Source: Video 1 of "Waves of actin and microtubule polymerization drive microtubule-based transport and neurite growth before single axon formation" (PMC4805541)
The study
The authors use live imaging of cultured rat hippocampal neurons to examine how actin, microtubules and microtubule-based transport behave during the multi-polar stage, when a neuron carries several immature neurites and none has yet been specified as the axon.

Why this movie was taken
It is part of the first, descriptive characterisation of actin behaviour in their culture system, with no drug or other perturbation mentioned. Primary neurons from embryonic day 18 Wistar rats express F-tractin-mCherry, a fluorescent marker of filamentous actin, shown in greyscale (brighter means more signal; expression level differs between cells). The text places this imaging at about one day in vitro. It is a single panel showing the entire field of acquisition, with many cells. Frames are 5 min apart; the printed clock runs from 0 to 495 min (100 frames). Scale bar 100 µm.

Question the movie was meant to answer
How is filamentous actin distributed in the cell bodies and neurites of these neurons, does that distribution change over hours, and how do the neurites themselves behave over the same period?

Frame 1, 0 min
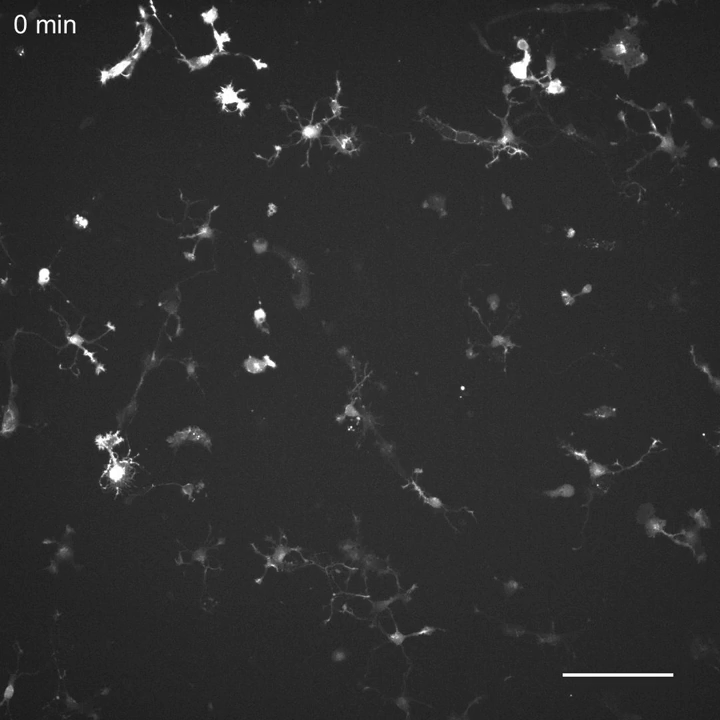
These hippocampal neurons, about a day after plating, are mostly multipolar: each soma carries several neurites, most of them short, and an axon normally emerges later from one of them. Each neurite is a microtubule-cored shaft ending in an actin-rich growth cone, where filaments assemble at the leading edge, flow rearward and are disassembled. Other work links looser, more dynamic growth-cone actin to easier microtubule advance, and so to growth. F-tractin-mCherry reports where filaments are, not how fast they turn over, and because expression differs, brightness is best compared within a cell.

F-actin is already unequally shared among sister neurites. The neuron at the left of the close-up has one thick, strongly labelled neurite with bright swellings along its shaft and at its tip, and another bright tip, while its remaining processes are thin and dim. The neuron near the close-up's centre likewise has a few short bright neurites. A much fainter process, some 65 µm long, appears to leave the lower side of its soma and reach a dim neighbouring cell, so brightness does not track length. Stages are mixed: a neuron right of the field's centre already has a thin neurite over 100 µm long, a spiky cell lacks long neurites, and compact, rounded cells may be unhealthy or not yet extended.

One frame cannot tell whether an actin-rich neurite is stably favoured or only briefly enriched; the coming hours test that.

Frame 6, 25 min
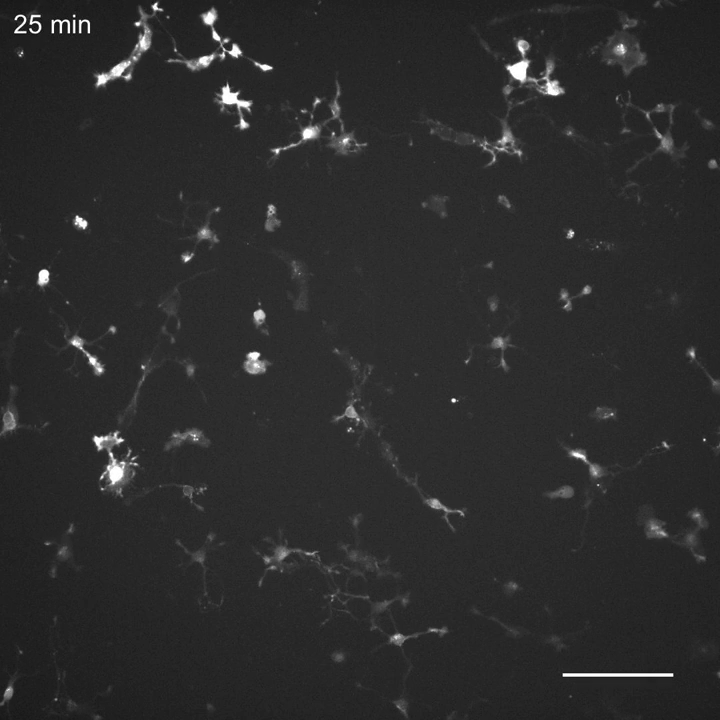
Filamentous actin is being reshared among sister neurites within tens of minutes, so enrichment can be transient. In the close-up's central neuron, the left and upper-right neurites fade while the tip of the lower-left neurite stays bright, and by 25 min a new F-actin patch bulges from the lower right of the soma, where the long faint process begins. The upper-right neuron concentrates F-tractin along one lower-left neurite by about 15 min. That neurite's looped distal extension dims but its outline remains, so actin can leave part of a neurite without the neurite being withdrawn. In the multipolar neuron near the right edge, one short neurite brightens as the tip of its long sister dims. The left neuron, by contrast, keeps its favoured neurite, its shaft swellings shifting toward the tip, while a sister tip dims and a curled process fades to a faint outline.

Local assembly, arriving actin patches or competition for a shared pool could each explain this; local thickening could add signal. The spiky cell has pushed out a process, mostly within 10 min, whose tip then swells like a growth cone. No neurite has clearly become an axon.

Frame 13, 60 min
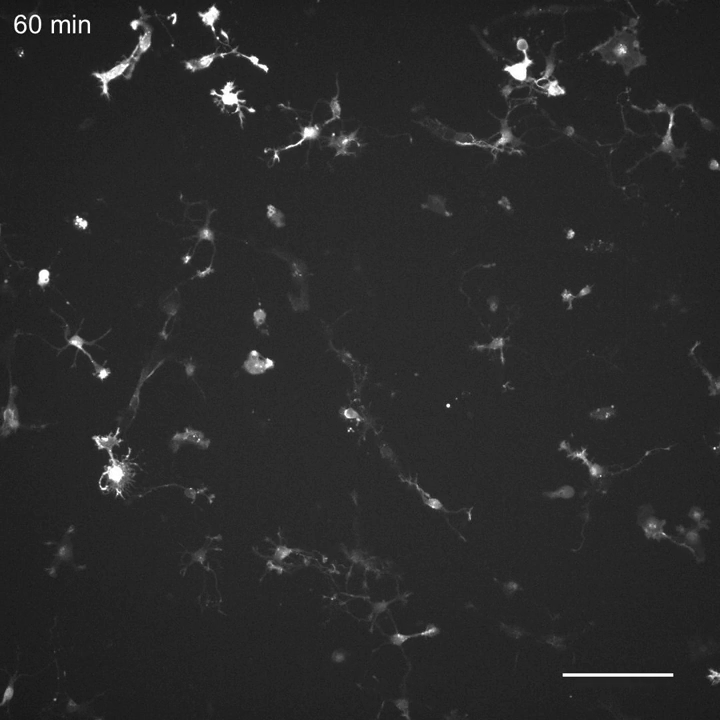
Filamentous actin is now travelling outward along a neurite that already exists. In the close-up's central neuron, the patch that bulged from the lower side of the soma at 25 min detaches and runs along the faint process visible since 0 min, reaching nearly 40 µm from the soma by 60 min, a little over 1 µm/min. Because the thin shaft was there before the patch, this is a moving growth-cone-like patch, an actin wave, rather than a new neurite growing out. Waves of this kind are known in cultured hippocampal neurons, usually at 2-3 µm/min (PMC5741660). The patch flares as it goes and leaves the shaft behind it thin. Meanwhile its sister's bright tip hardly advances.

The left neuron's favoured neurite loses its shaft swellings, mostly by about 35 min, as they move into the tip. The tip stays bright and advances only about 5 µm. An actin patch travelling outward and merging with the cone would fit, though 5 min sampling does not exclude disassembly in place.

Actin-rich tips can also collapse or stall. The spiky cell's swollen tip thins to a fine spike, so that growth cone was short-lived, while the multipolar neuron near the right edge keeps its enriched short neurite, now spikier. No lasting axon-like winner is evident.

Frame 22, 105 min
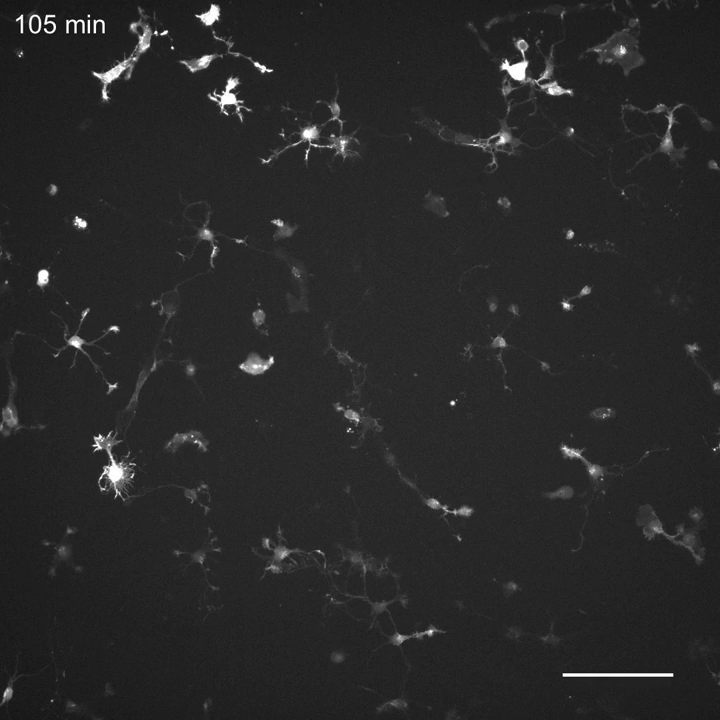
Filamentous actin is now switching between sister neurites by way of travelling patches. The left neuron's long-favoured neurite loses more than half of its tip signal between about 75 and 105 min. From about 80 min F-tractin brightens along its upper and right sisters, moving outward to end as bright tips by 105 min, each sister lengthening by roughly 10 µm. Its "favoured" status was therefore temporary.

The central neuron does the same in several neurites. The wave on its lower neurite passes onto the dim neighbouring cell by about 90 min, having averaged about 1.3 µm/min. A bright swelling leaves the right of the soma near 80 min and moves out along an existing faint process at about 1 µm/min, and a second patch occupies the proximal part of the lower neurite by 100 min. Two sisters therefore carry waves together, and one neurite hosts two in succession.

The upper-right neuron's enriched neurite also fades as its other processes brighten.

Growth does not require a rising actin supply: the left neuron's dimming neurite still advances by about 10 µm, presumably using the actin left in its cone and unlabelled microtubules in its shaft. The multipolar neuron near the right edge, however, keeps its enriched short neurite, so switching is not synchronous.

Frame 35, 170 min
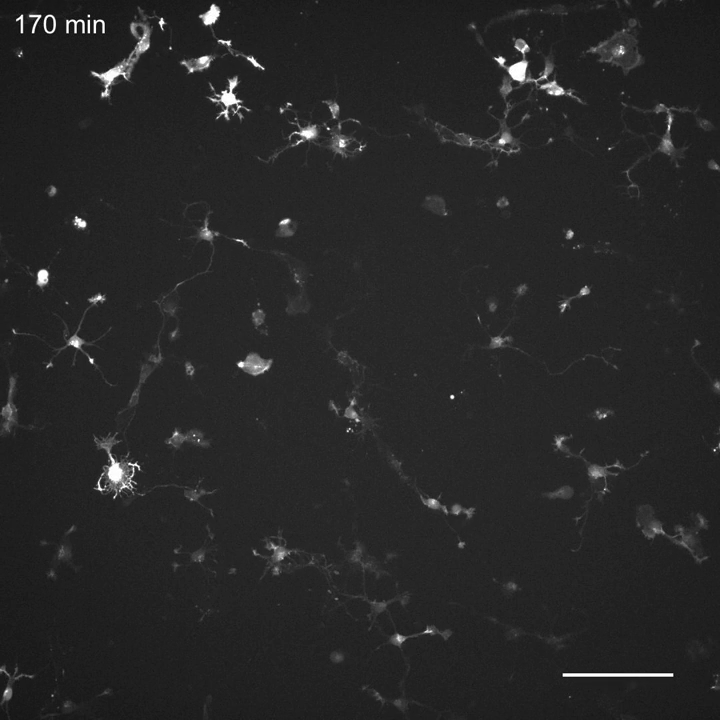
Actin waves continue to follow one another down the same neurites. In the central neuron, the second patch on the lower neurite swells near the soma, then runs along the established shaft at roughly 1 µm/min from about 125 min and dims as it reaches the neighbouring cell by 170 min. The right-hand patch fades distally by about 125-135 min, and another leaves the soma along the same neurite by 140 min, so waves run in two sisters at once. Local assembly and disassembly probably move each patch, rather than transport of intact filaments; other work attributes wave motion to directional actin treadmilling (PMC5372798).

Enrichment keeps rotating elsewhere, and length changes with it. The left neuron's right neurite loses its bright tip and shortens by about 5 µm. Its upper sister receives fresh patches, rebuilds a broad growth cone by 170 min and is about 20 µm longer than at 105 min. The upper-right neuron dims its lower neurite and brightens upper ones. In the multipolar neuron near the right edge, the F-actin held for nearly two hours in the proximal half of the short neurite moves out into its tip from about 110 min. The shaft dims and the tip advances about 10 µm, so the long-lived enrichment ended as outward movement, not simply loss.

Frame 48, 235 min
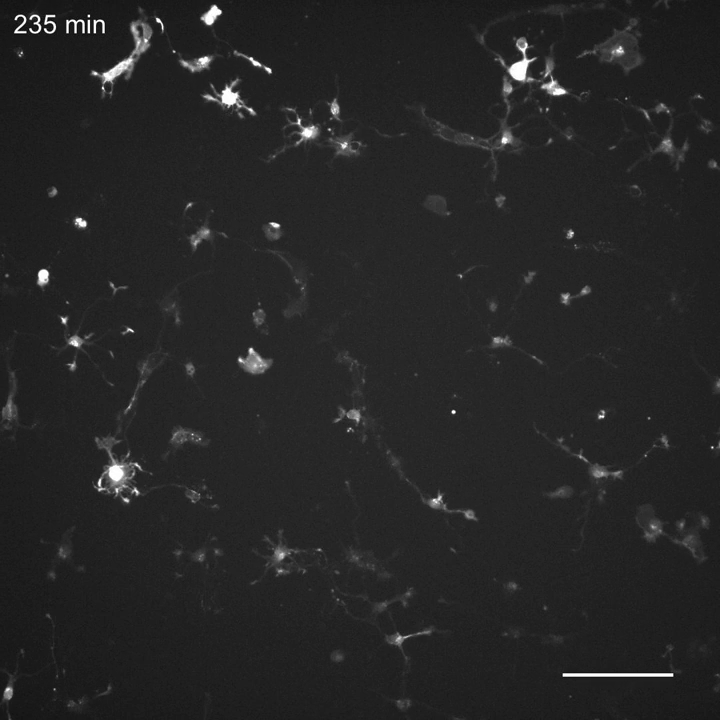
Actin waves now visit most of the central neuron's neurites. The patch on its right neurite runs outward at roughly 1 µm/min and fades along the neighbouring cell by about 200-215 min. A third wave on the lower neurite starts by 180 min, while the right one is still travelling, and fades by 215 min. F-tractin then builds at the left of the soma and climbs the curved upper neurite by 235 min, while both earlier hosts stay dim. The waves overlap, so any shared actin supply is not limited to one at a time.

The left neuron also carries overlapping waves. One reaches its lower-right tip by about 190 min; near 195-200 min two more leave the soma together, along the right and upper neurites.

Wave arrival accompanies growth. The left neuron's right neurite, which had shortened while dim, regains its cone and lengthens by about 20 µm. Its upper neurite, whose cone reformed by 170 min, advances about 20 µm and ends as a three-pronged tip, with the second wave coming up behind it. In the multipolar neuron near the right edge, the short neurite's enriched tip sends a process out by more than 20 µm between 170 and 190 min, and a wave along its long neurite then rebuilds that growth cone. Arriving actin could widen the cone and admit unlabelled microtubules, though this is correlation. No neurite yet looks committed.

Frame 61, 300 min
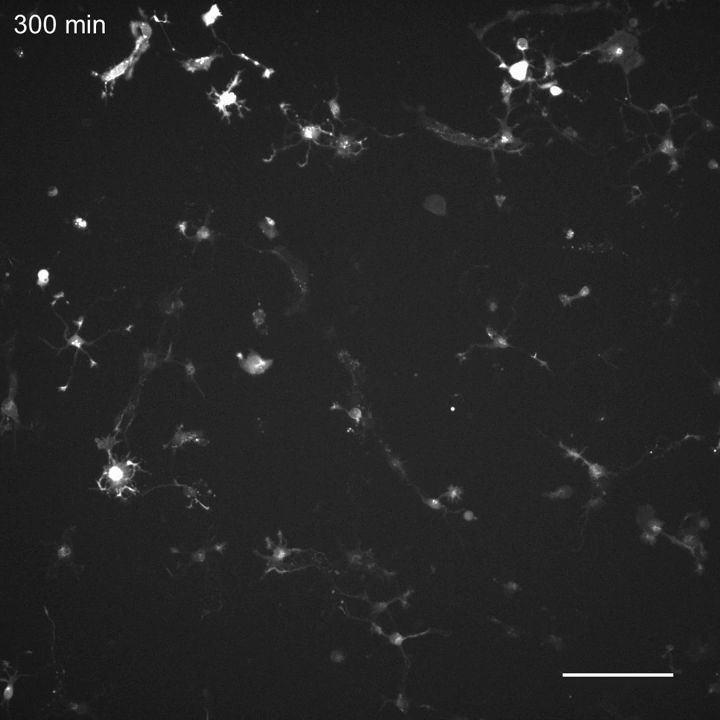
Neurite length now visibly follows actin supply: neurites receiving waves lengthen, while neurites whose tips have dimmed shorten. The left neuron's lower-right neurite, without a new wave since about 190 min, dims and withdraws by about 25 µm between 235 and 285 min. One prong of its upper neurite advances until about 260 min, dims by 275 min and then shortens by about 10 µm. Its lower neurite, by contrast, lengthens by roughly 20 µm as two waves pass down it. Loss of F-actin may leave contractile forces unopposed, though tension is not measured here.

Waves recur in the same neurites. In the left neuron, patches are partway along both the upper-left and lower neurites at 235 min, and again near 280 min; the second pair reaches the tips by 300 min. Another wave leaves the soma along its right neurite by 245 min, moves at about 1.5 µm/min and refreshes a bright cone by 265-270 min. The repetition suggests intermittent actin assembly near the soma. The upper-right neuron sends waves down two lower neurites, staggered by about 10 min, and the central neuron's curved neurite fades as F-actin moves leftward into a growth cone.

The multipolar neuron near the right edge shows the most sustained growth: the cone rebuilt on its long neurite advances steadily, about 20 µm by 300 min.

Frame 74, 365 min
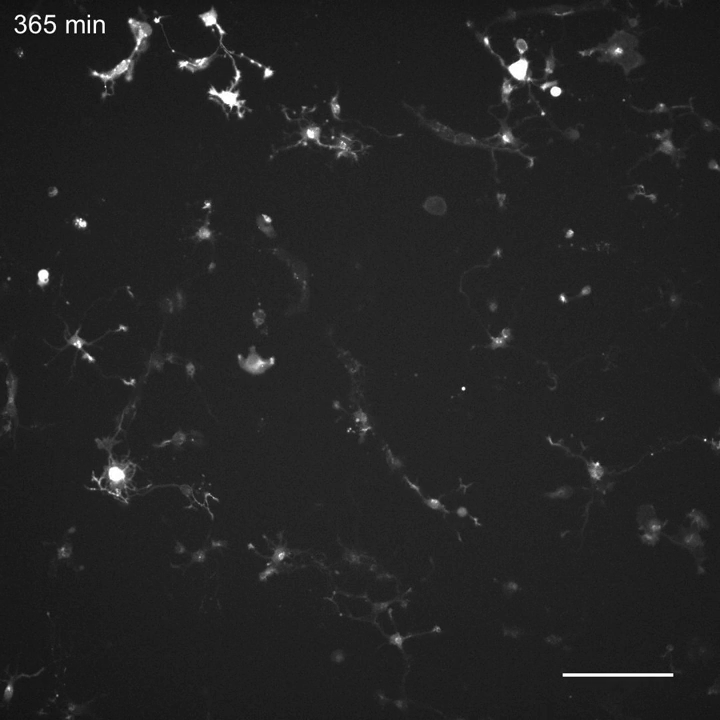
Actin waves now restore length that neurites had lost. A patch just above the left neuron's soma at 300 min runs out along the upper neurite at about 2 µm/min, faster than most earlier waves. The dim tip has drawn back a little further by 310 min; once the patch reaches it near 325-330 min, the neurite advances about 20 µm and ends as a thin, hooked tip. The lower-right neurite regrows with repeated patches: its tip advances about 25 µm between 310 and 365 min across ground where no shaft remained after its withdrawal, so this is outgrowth, while another patch has entered behind it by 365 min. The right neurite dims and shortens by several micrometres, then a wave refills its tip at 365 min without yet carrying it further. The lower neurite dims after about 320 min and shortens. Other cultures likewise show tips drawing back as a wave approaches, then advancing after it merges (PMC5741660).

The central neuron's left growth cone folds back and is lost between about 310 and 330 min. Patches then move up one neurite and down another, together. Freed actin may feed these waves, but new assembly near the soma is equally possible.

The long neurite of the multipolar neuron near the right edge reaches a neighbouring process by about 315-320 min and stays there on a dim shaft. Contact or microtubules may hold it.

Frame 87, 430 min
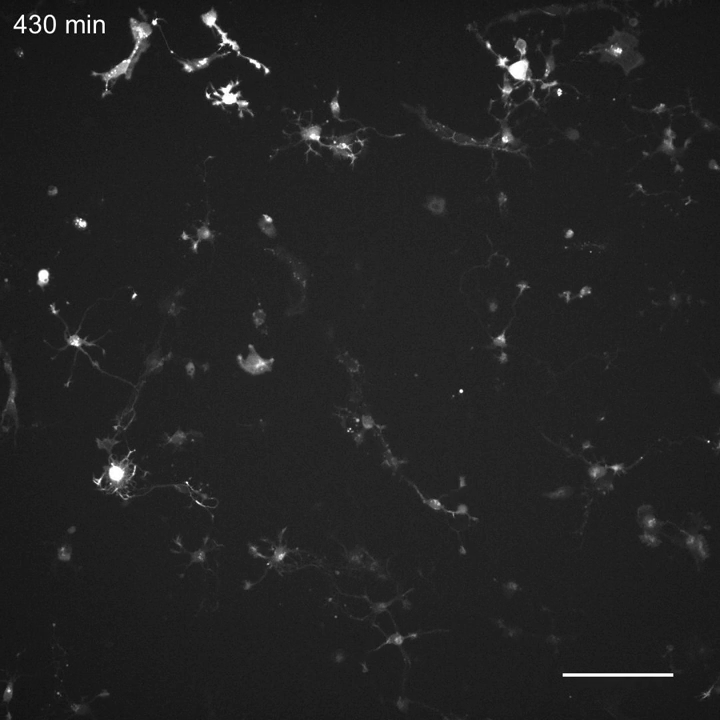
Actin waves now produce new outgrowth as well as refilling old tips. The central neuron's upper patch stalls until about 395 min, then moves some 40 µm outward by 420 min at nearly 2 µm/min and fades, leaving a thin process. No shaft was detectable there beforehand, so this is probably renewed outgrowth. F-actin next builds in the soma and leaves to its lower left as a forked growth cone. A neuron at the upper right of the field does likewise: a wave that reached the end of its curved lower neurite is followed by about 40 µm of new extension by 400 min, which remains.

In the left neuron, the lower-right neurite touches a neighbouring bundle of processes by 370 min. The wave behind it, at about 1.6 µm/min, reaches the contact by about 395-400 min. A small residual swelling then drifts back toward the soma, a rare reversal, yet the shaft stays extended. The right neurite advances as its refilled cone moves on to 380 min, then dims and withdraws by more than 20 µm by 410 min. The upper neurite carries two waves in succession; the second travels at about 2 µm/min between 400 and 420 min and forms a compact bright tip that has begun to turn by 430 min. F-actin then appears in the upper-left and lower neurites.

The multipolar neuron near the right edge also switches, dimming its upper-left neurite while a patch brightens near the soma on its long one.

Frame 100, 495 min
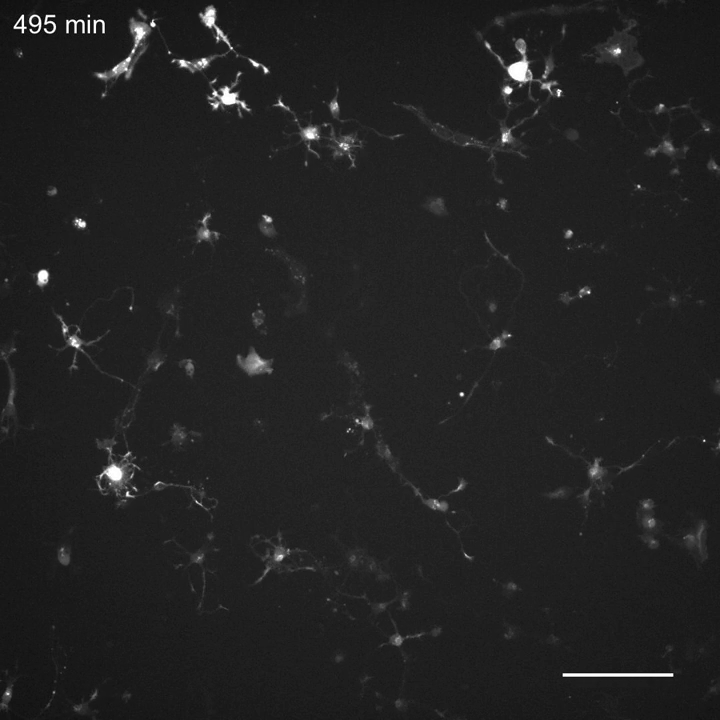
Actin waves continue to the end, and although some neurites have kept new length for an hour or more, none can be called an axon after more than eight hours. In the left neuron, the compact tip of the upper neurite opens into a triangular growth cone and advances roughly 10-15 µm by about 460 min. Only then does another wave, visible above the soma from about 450 min and moving at about 2 µm/min, reach the distal shaft near 475 min. Advance can therefore continue for some 40 min after an arrival. By the end F-actin has moved on to the upper-left neurite, and another wave runs along the lower-right neurite, which still reaches the neighbouring bundle.

The central neuron's forked cone shrinks and dims by 450 min; F-actin then enriches a right-hand neurite and next an upper one. Its thin upper process dims but remains traceable.

The clearest new neurite comes from a neuron right of the field's centre: a growth cone leaves the lower side of its soma and advances roughly 75 µm between 430 and 480 min, about 1.5 µm/min, where no shaft was visible. At 490-495 min F-actin lies along this neurite and an upper one together, so waves need not alternate.

Recurrent polymerisation, probably starting near the soma, appears to sample neurites repeatedly before any is committed.

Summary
These multipolar neurons repeatedly redistribute filamentous actin among immature neurites. Enrichments probably arise by polymerisation in or near the soma and travel outward as actin waves, probably by local assembly and disassembly, into the growth cone. Microtubules, unlabelled here, presumably support the shafts.

The left neuron starts with one strongly favoured neurite, but that neurite loses its shaft swellings by about 35 min and more than half of its tip signal between 75 and 105 min, as sister tips brighten. From 25 min the central neuron's patches can be followed along a faint shaft present at 0 min; waves move mostly at 1-2 µm/min across cells. Sisters carry waves together from about 95 min, and waves continue to 495 min.

Length changes with the waves. Tips advance by about 10-40 µm around or after wave arrival, and dim tips often draw back by 10-25 µm until another wave comes. A few neurites keep their new length, but none could be identified as an axon.

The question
The movie answers the question clearly for actin distribution and well for neurite behaviour. F-tractin is unequally shared among somata, shafts and tips (0 min), and the enriched neurites change over tens of minutes to hours (compare 60, 235, 365 and 495 min). Frames at 25-90 and 125-170 min show travelling patches best. Neurites extend and retract asynchronously: the left neuron's lower-right neurite withdraws about 25 µm between 235 and 285 min and regrows with new waves by 365 min.

Causation remains unresolved: faint shafts can make a wave resemble outgrowth, thickness affects brightness, and nothing was perturbed. Without axonal or microtubule markers, the movie cannot show commitment.

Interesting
1. Neurites lengthen with waves and shorten between them. The left neuron's right neurite lengthens by about 20 µm with the wave of 200-235 min and withdraws by more than 20 µm by 410 min after its tip dims. Its upper neurite keeps advancing for some 40 min after a wave arrives at 420 min. Waves may supply the cone and oppose contraction. The pattern is well supported in this cell; its cause is not. Published work disagrees about net growth: some reports find tip retraction followed by net advance (summarised in PMC5372798), another finds no net elongation (PMC5741660). Tracking tips with EB3, with and without myosin II inhibition, would help.

2. Sister neurites can host waves together. Paired waves in the central neuron at 95-200 min and in the left neuron at 195-300 min argue against strict one-at-a-time allocation, though a shared pool could still limit their number or size. Overlap is well supported; its cause is not. Testing whether wave onsets are independent, and photoactivating actin in the soma to follow its supply, would help.

3. Some neurites escape retraction. The right-edge neuron's long neurite gains about 30 µm after a wave arrives near 225 min, meets a neighbouring process by about 320 min and still reaches it at 495 min. The left neuron's lower-right neurite also persists after touching a bundle at 370 min. Contact may anchor them, or microtubules may hold them; in other neurons a microtubule-stabilised nascent axon resists retraction (PMC13538037). Persistence is well supported, its mechanism only a guess. A tubulin marker and local microtubule depolymerisation would test it.

